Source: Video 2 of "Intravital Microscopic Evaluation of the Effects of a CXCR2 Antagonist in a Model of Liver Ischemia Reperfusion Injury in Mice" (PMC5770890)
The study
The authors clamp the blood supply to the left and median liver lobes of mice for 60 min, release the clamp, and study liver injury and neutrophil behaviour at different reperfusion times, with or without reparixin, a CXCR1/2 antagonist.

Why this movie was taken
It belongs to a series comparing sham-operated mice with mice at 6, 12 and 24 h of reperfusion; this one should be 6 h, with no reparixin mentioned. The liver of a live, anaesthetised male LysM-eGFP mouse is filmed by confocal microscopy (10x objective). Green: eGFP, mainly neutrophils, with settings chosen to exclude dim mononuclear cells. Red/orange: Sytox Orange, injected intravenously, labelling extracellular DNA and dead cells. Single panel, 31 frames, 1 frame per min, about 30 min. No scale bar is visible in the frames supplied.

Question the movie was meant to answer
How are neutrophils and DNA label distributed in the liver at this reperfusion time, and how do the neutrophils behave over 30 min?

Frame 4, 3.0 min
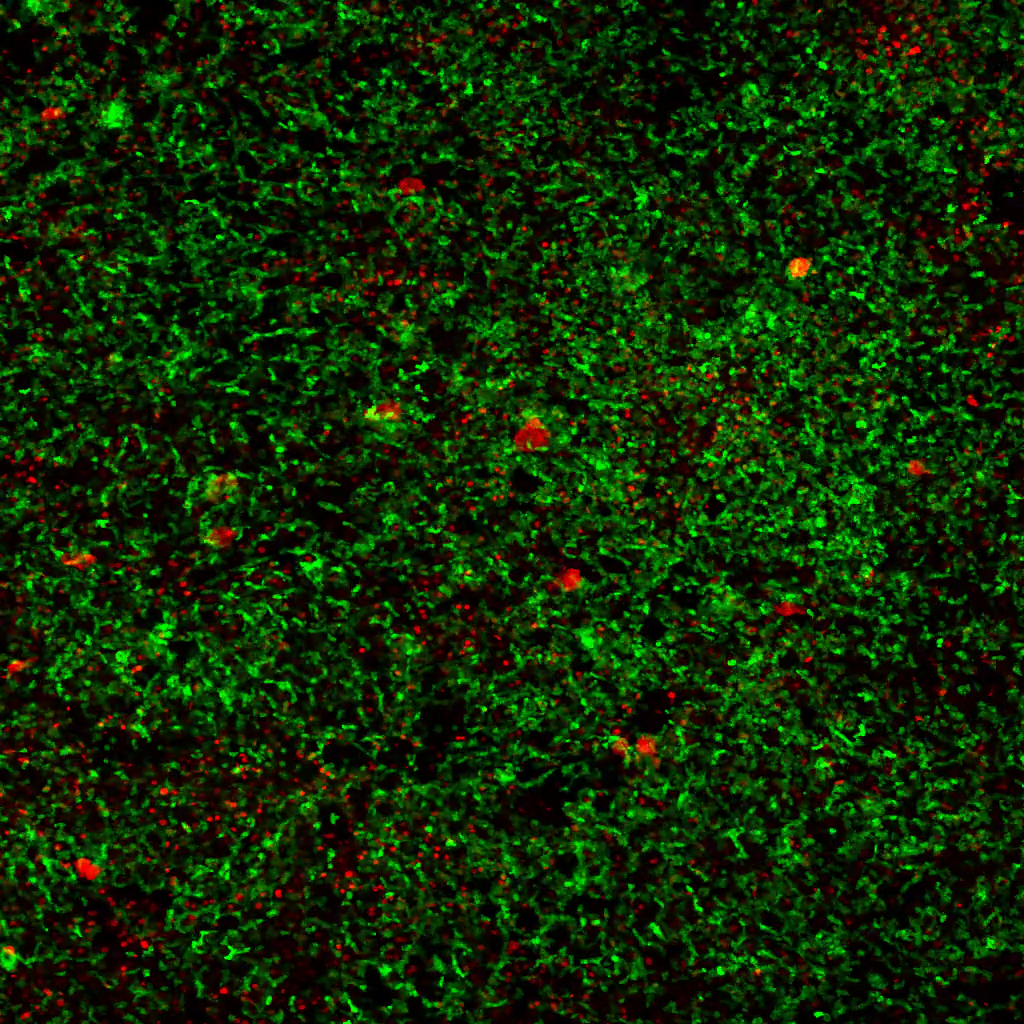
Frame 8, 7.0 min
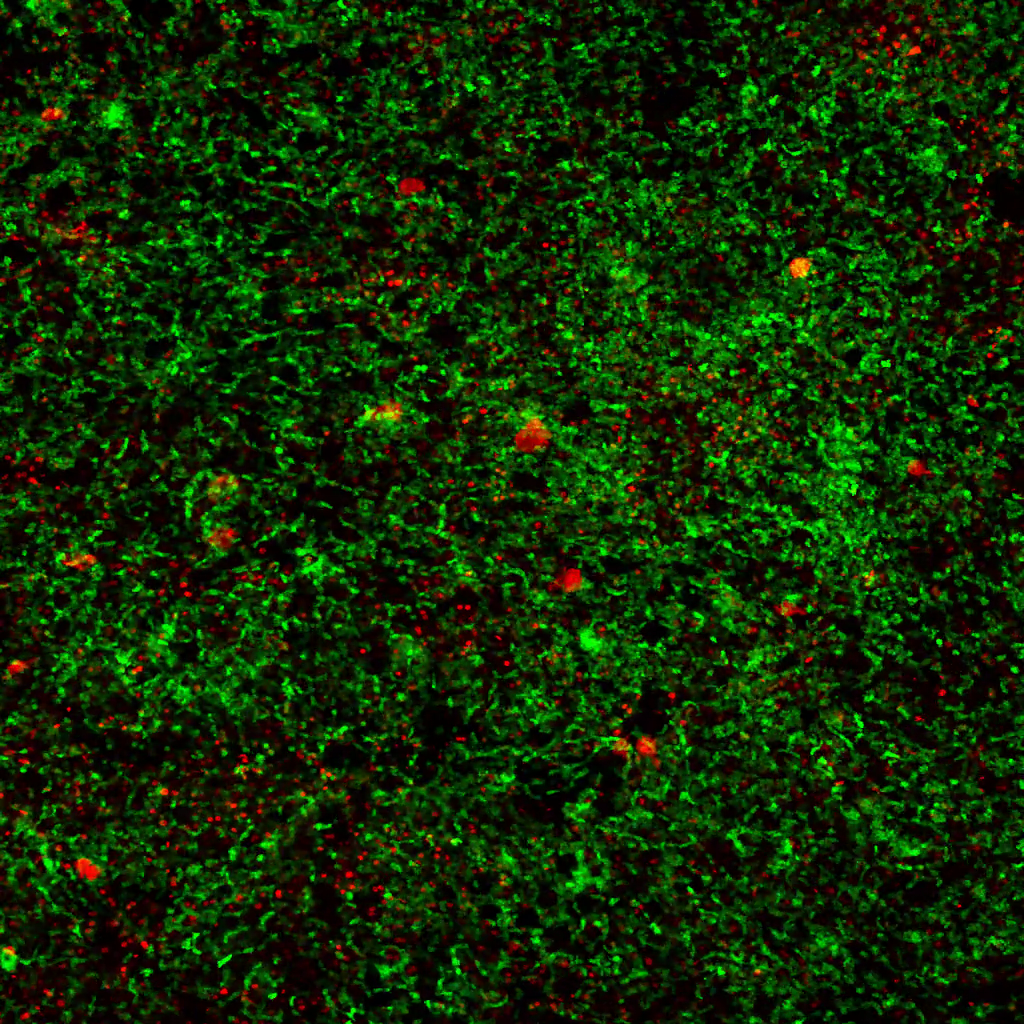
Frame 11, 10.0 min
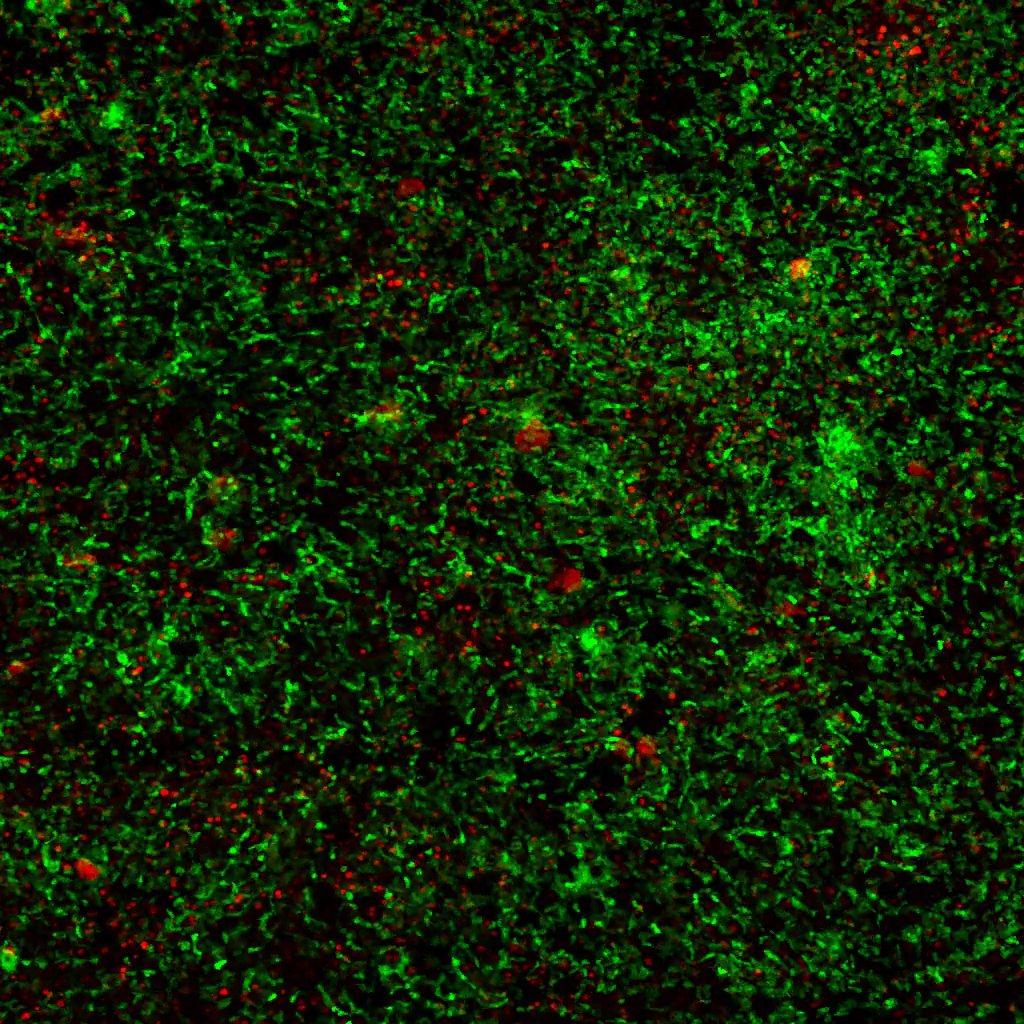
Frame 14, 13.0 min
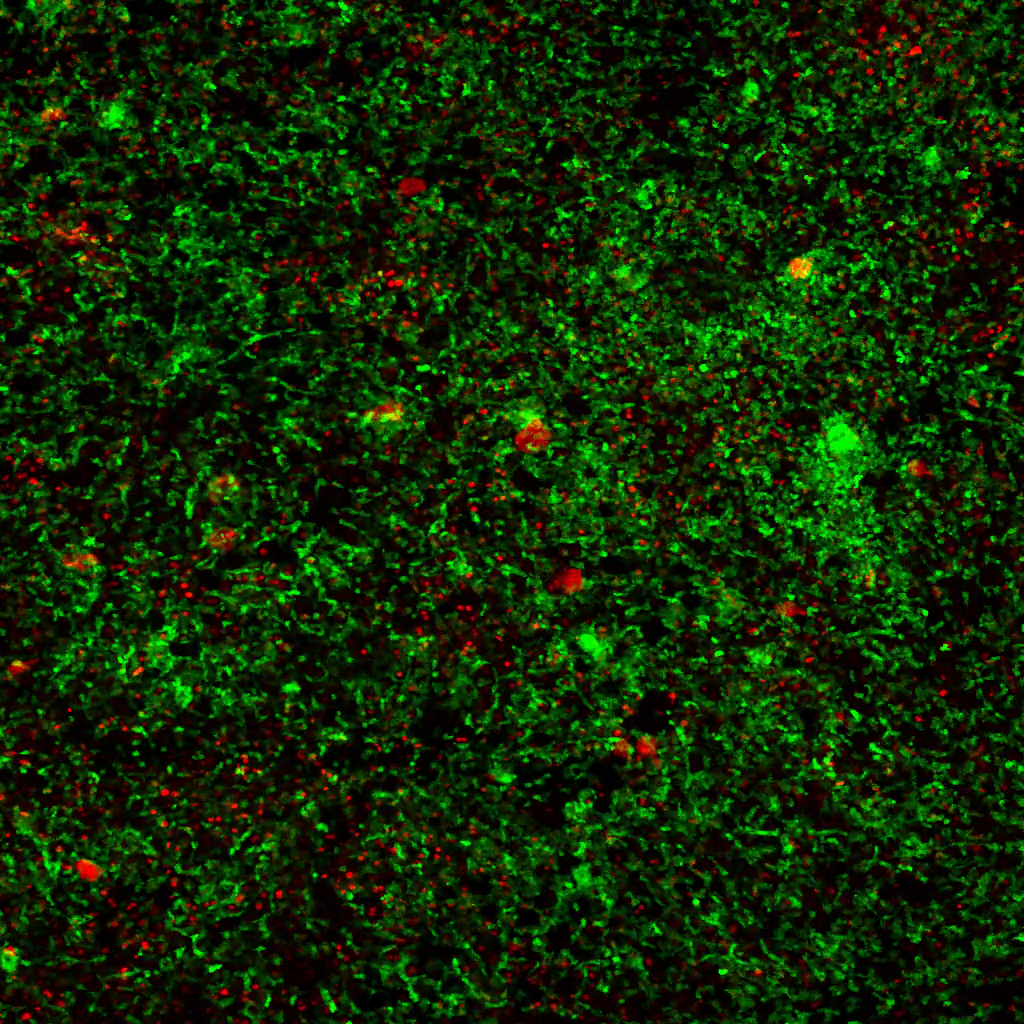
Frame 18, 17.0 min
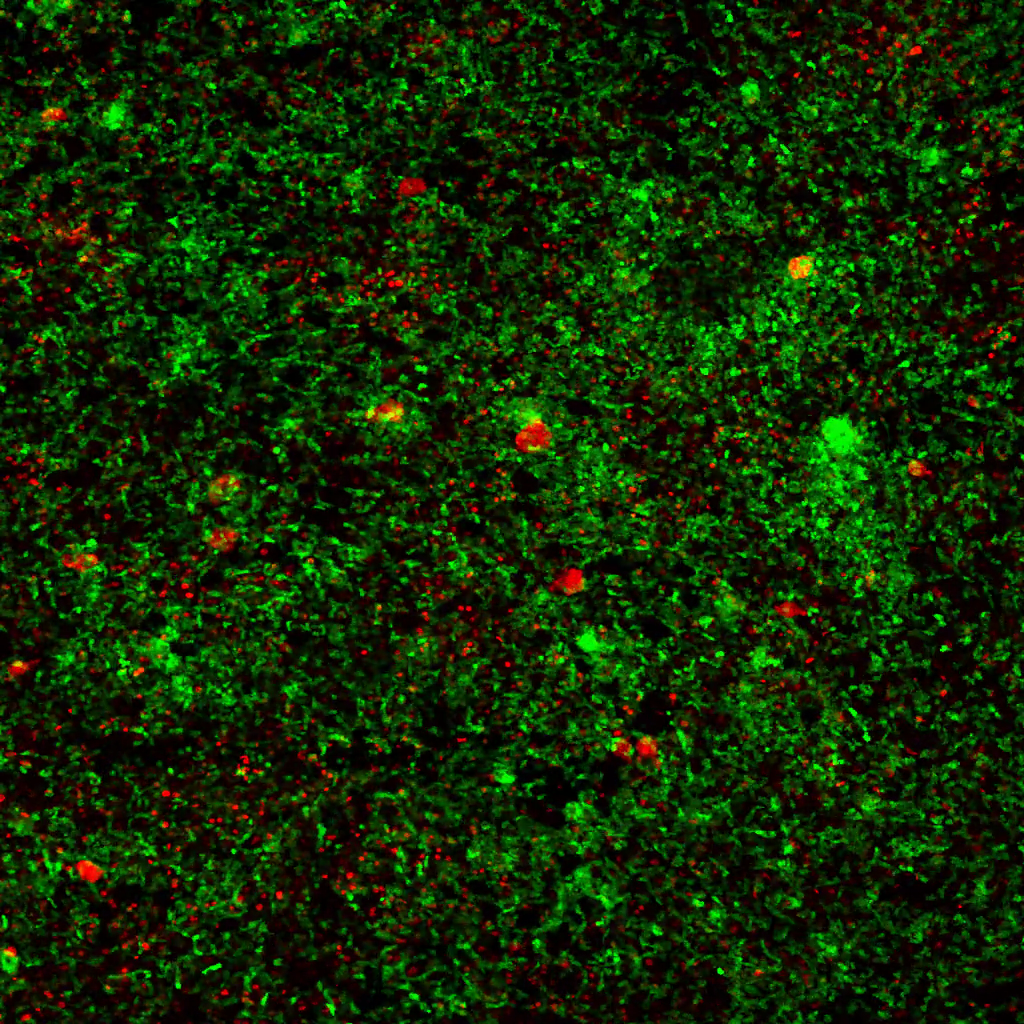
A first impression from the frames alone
A neutrophil cluster assembles during filming beside Sytox-labelled debris, not on it, and its centre stays free of clear Sytox. Seen: eGFP begins to crowd at 4-5 min, forms a knot by about 9-10 min and a nearly solid core by about 13 min, and the core lasts to 30 min. Nearby Sytox landmarks stay in place. Known: swarms in other tissues often start around dead cells or a dying neutrophil. Inference: the trigger may be live-cell signalling, a small death event above or below the plane, or a flow trap rather than the visible debris. This start-to-plateau sequence inside an already saturated infiltrate is the clearest event in the movie. Chance placement near debris is quite possible with a single cluster.

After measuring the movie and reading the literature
Neutrophil cluster forms away from stained dead cells
In one mouse liver, said to be six hours after blood flow was restored, one neutrophil cluster assembles from its immediate surroundings in about ten minutes at a spot with no visible dead-cell DNA; the paper already circles this cluster but does not describe how it forms.

The tests that would settle cause, a z-stack, a plasma label and receptor blockade, cannot be run on this movie. What follows is one event in one mouse.

One neutrophil cluster in this reperfused liver assembles during filming. Green at the site is at background in frames 1-3, starts up at frames 4-5, passes half its rise at about frames 8-9 and is flat by frames 15-17; the surrounding annulus hardly changes. It is the largest local rise in the field, about twice the next.

The cells come from close by. Optical flow converges from 20-60 px at 0.91 px/min during frames 4-10, beyond all 1,362 random centres, with none further out. It is inward in 8 of 8 directions, strongest from below, where a loose crowd already lay. Close-ups show many cells packing together. Nearby fixed red puncta keep their pattern, so a focus shift is unlikely. Loss from the surrounding ring is weak, at the 10th percentile of the field, so some cells may arrive from other depths. Of ten clusters circled in the paper's figure, only this one shows significant inflow; the other nine rise 1.1- to 2.0-fold without it.

The core has no clear Sytox. Its red is below the field median before and after and gains nothing, although the test finds dye gains elsewhere. This holds for one plane and for dye delivered by blood. 'Beside debris' should be dropped: 39% of random points lie as close. The ten clusters together lean towards debris, p = 0.06, and two sit on it. A Sytox spot about 140 px away brightens at onset; one coincidence decides nothing.

Swarming is the best explanation, inferred from the form of the event. Its trigger cannot be told. A vessel trap is less likely given inflow from all sides, but not excluded. The other three movies show no such assembly: sham has no clusters, and those at 12 and 24 h are already formed and often mixed with Sytox.

The paper has much of this. Fig 3B circles this cluster, Fig 4F counts clusters with a 6 h peak, and the Discussion mentions swarming; Figs 6 and 8 add nothing on clusters. Assembly and Sytox at the core are not described in the parts I read. Zebrafish pioneers exclude propidium iodide before swarming, and a review states that swarms can form without dying neutrophils. So this is a clear example of a known kind.

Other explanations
1. Existing cluster moving into focus: about 4%. For: single plane, weak ring depletion. Against: site-specific inward motion from 8 of 8 sectors, and neighbouring red puncta unchanged.
2. Flow trap or plug in a vessel: about 10%. For: tail below the core, strongest inflow from below (-1.38), no plasma label. Against: inflow from every direction, including above (-0.36); a single feeding channel predicts one side.
3. Cell death out of plane or dye-inaccessible as the trigger (a cause within swarming, about 50%). For: Sytox bodies are common; 12-24 h clusters overlap Sytox. Against: no red gain in the core up to frame 31.
4. The Sytox spot at (868,575) as trigger: about 10%. For: brightens at swarm onset, foot of the tail. Against: about 140 px from the core.
5. Chance position near debris: very likely for this cluster (39th percentile). Across 10 circled clusters the median distance is 57 px against 90 px by chance, p = 0.06, which leans against independence from debris; 2 of 10 sit on Sytox.
6. Brightening of one cell or display artefact: under 3%; the core is many cells wide and built from incoming cells.

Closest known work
PMC5770890 (opened; source, nearest): same cluster circled and counted, swarming mentioned. Left as new: its assembly time course, inflow, and low Sytox at the core, in one event.
PMC8298094 (Isles 2021, opened in passages): zebrafish swarms start around a pioneer neutrophil that excludes propidium iodide in all observed initiations and releases chromatin later. Same: no dye uptake before swarming. Differs: fish tail wound, debris all around, pioneer resolved.
PMC9038224 (review, opened in passages): swarms can form without dying neutrophils, though fragments are often seen in swarm centres in vivo. Covers the claimed surprise.
PMC7372224 (Poplimont 2020, opened in passages): neutrophils contact necrotic tissue, then relay through connexin-43; contact is seen there, not here.
PMC9802210 (opened in passages): swarming in LysM-eGFP mouse colon 6 h after biopsy; different organ and injury.
PMC11493610 (review, opened in passages): swarming in more than 30 inflammatory conditions.
PMC4389265 (abstract only): NETs in liver vessels in infection.

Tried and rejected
Focus shift or drift as cause: rejected. Bleed-through or clipping hiding red: not found. 'Beside debris' as meaningful: at chance for this cluster. New Sytox at the core: none, with a working positive control (a check ran out of memory). One-sided feeding: inflow is from 8 of 8 sectors. Ring depletion as strong support: dropped, only 10th percentile. Other circled clusters as further swarms: not significant, 0 of 9. A late rise at (437,819) in the 12 h movie (+42) was not pursued; that movie varies in brightness.

